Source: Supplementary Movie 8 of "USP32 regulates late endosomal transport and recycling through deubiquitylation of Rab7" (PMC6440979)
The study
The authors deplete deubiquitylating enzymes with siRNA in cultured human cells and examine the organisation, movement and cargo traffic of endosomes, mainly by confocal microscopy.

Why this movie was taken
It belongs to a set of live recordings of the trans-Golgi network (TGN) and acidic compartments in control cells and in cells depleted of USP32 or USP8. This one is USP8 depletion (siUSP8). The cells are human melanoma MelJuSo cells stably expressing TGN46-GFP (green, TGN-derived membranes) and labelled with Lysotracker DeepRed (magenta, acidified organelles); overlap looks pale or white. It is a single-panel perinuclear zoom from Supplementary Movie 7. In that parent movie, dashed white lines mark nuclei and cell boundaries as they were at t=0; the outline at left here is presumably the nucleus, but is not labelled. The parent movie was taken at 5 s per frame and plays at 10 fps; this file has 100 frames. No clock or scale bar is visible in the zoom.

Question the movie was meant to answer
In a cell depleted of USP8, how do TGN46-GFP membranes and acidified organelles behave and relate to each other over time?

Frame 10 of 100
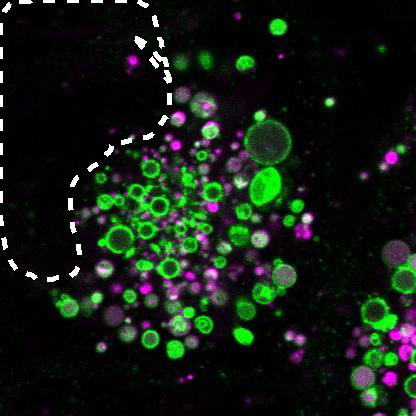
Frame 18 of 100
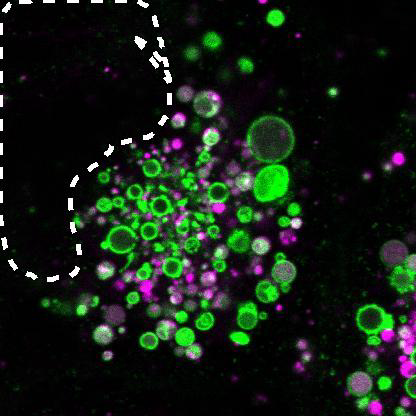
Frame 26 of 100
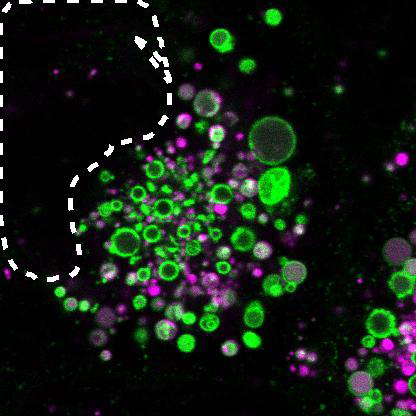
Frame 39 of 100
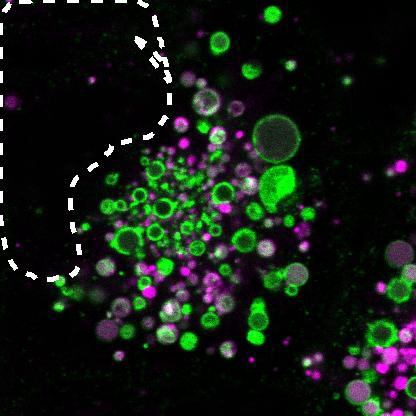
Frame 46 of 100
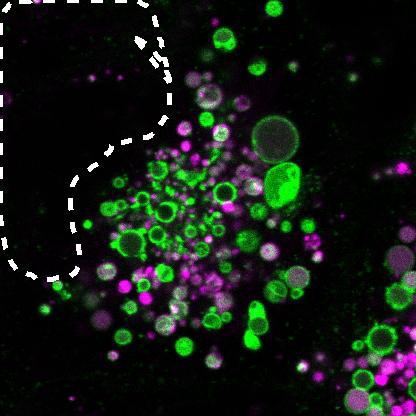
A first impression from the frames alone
The long-docked acidic organelle forms a broad crescent-like interface with enriched overlap, and slowly shifts round the rim. The notes report persistence. The additional feature is the shape of the contact: in later frames (about 54 to 100, clearest at 60, 83 and 97) the shared edge is a pale arc, as if the acidic organelle is flattened against or wraps part of the rim. The contact also moves from beneath the vacuole towards its nuclear side without detaching. A spread interface that can slide would suggest adhesion through many mobile tethers, not one fixed link or simple crowding. Optical blur of two bright neighbours can also make a pale arc, so adhesion is inference.

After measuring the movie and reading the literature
Long vesicle contact; pale crescent fits image blur
In one pair in one USP8-depleted cell, a strongly acidic organelle stays beside a TGN46-coated bubble for about eight minutes and its position shifts by about 19 degrees, but the pale crescent between them is what blur of touching round bodies gives, plus a second small acidic body, so flattening or sliding adhesion is not shown.

The test that would settle contact geometry, a z-stack or EM of this interface, cannot be run on this single-plane movie. The blur test named by the first reader could be run, and it came out against the crescent.

In one pair in one USP8-depleted cell, a strongly acidic organelle about 0.9 µm in radius sits beside a TGN46-rimmed vacuole about 1.4 µm in radius in all 100 frames, about 8 minutes. That is sound, but not unique: a second ring in the same cell keeps a small acidic neighbour for 71 frames, and that neighbour looks nearly still among several rings. Crowding could do the same here.

The contact angle moves from 90° to 109° between the first and last ten-frame windows, more than local or whole-cluster rotation, which is under 4° and opposite in sign. It is not a slow slide. The angle dips to about 83°, returns, and then changes by 26° in a single step between frames 72 and 73 before staying near 108°. The vacuole is a featureless ring, so its own turning is invisible.

The pale arc is real in the pixels, but an isolated acidic body of the same movie, pasted beside clear rim at each frame's measured distance, gives half-arcs of 27, 33, 30 and 36° in the four periods. The real free side gives 24, 27, 30 and 33°, no longer in any of four. The longer nuclear-side arc, up to 63°, coincides with other acidic signal, resolved as a second small body in frames 71-100. The main body stays near round, and late in the movie its red signal passes the rim centre-line, as projected overlap would give. TGN46 is not raised at the contact. Against this reading, the rim peak lies slightly inward at the contact, which the codec test does not explain, and the body is about 7% wider sideways. A shallow dent below resolution is therefore not excluded.

No independent repeat was found in three other movies. The control has too few rings, and the USP32 movie is too crowded to be specific. The source paper already says TGN membranes remain stuck on acidified endosomes after USP32 or USP8 loss, and its Supplementary Fig. 1 shows enlarged, touching rings after USP8 loss. Flattened, tethered late endocytic organelles are known by EM after CHMP6 loss. What is seen is long adjacency with a net shift; flattening, tethers and the role of USP8 in them are untested.

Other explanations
(1) Real adhesion with a small flat or dented contact below resolution: about 12%. FOR: 100-frame adjacency; rim peak slightly inward; a similarly bright body approached another ring (gap about 1-1.5 px at f81-91) and left by f93; flattened tethered zones are known by EM. AGAINST: arc no longer than the blur null, no loss of radial width, a second long-lived neighbour in the same cell looks like crowding. (2) Many mobile tethers with sliding: about 3%. FOR: net +19° beyond cluster rotation. AGAINST: the angle goes back and forth and its main change is one 26° step between two frames; rotation of a featureless ring cannot be seen. (3) Channel shift or codec alone: about 5%. FOR: coarse chroma, saturation. AGAINST: shift 0 px; red really overlies the rim.

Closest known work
Nearest opened: PMC8186482. EM in HeLa: CHMP6 depletion gives arrays of about 22 nm tethers at closely apposed, flattened membranes of MVBs and swollen endolysosomes. Same: long-lived tethering of swollen late endocytic organelles with a flat zone. Differs: other gene, EM not live. It cites Row et al. 2006 (UBPY/USP8) among EM reports of tethered late endocytic organelles; Row 2006 was not opened. PMC6440979 (source, opened): same movie, TGN membranes stuck on acidified endosomes; no crescent or sliding. PMC12143387 (opened): HOPS-dependent 'tethering lock' after Syx17 loss in Drosophila; persistent docking, different organelles and cause. PMC6925526 (opened by keyword): USP8 review, no contact geometry seen. PMC11584181, PMC10783432, PMC5026700: abstracts only. Left as new: only the 8-min duration and +19° shift of one pair.

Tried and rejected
Channel misregistration (0 px) and cell rotation (-3.9°/-0.6°) as causes. Elongation of the body at f73-99 from a one-blob track (tangential/radial about 1.6-1.9): it was two bodies. A small arc excess over the first transplant: removed by the frame-matched transplant. Adding 20-40 levels of haze makes the null longer still. TGN46 enrichment. Gap against arc length at f54-70: r -0.2, uninformative. Uniqueness of the long contact: a second 71-frame neighbour in the same cell speaks against it. Three Movie 7 hits on annotation discarded. The lower-pair ring fit at f77 is poor and not used. A first channel-shift script failed and was rerun.

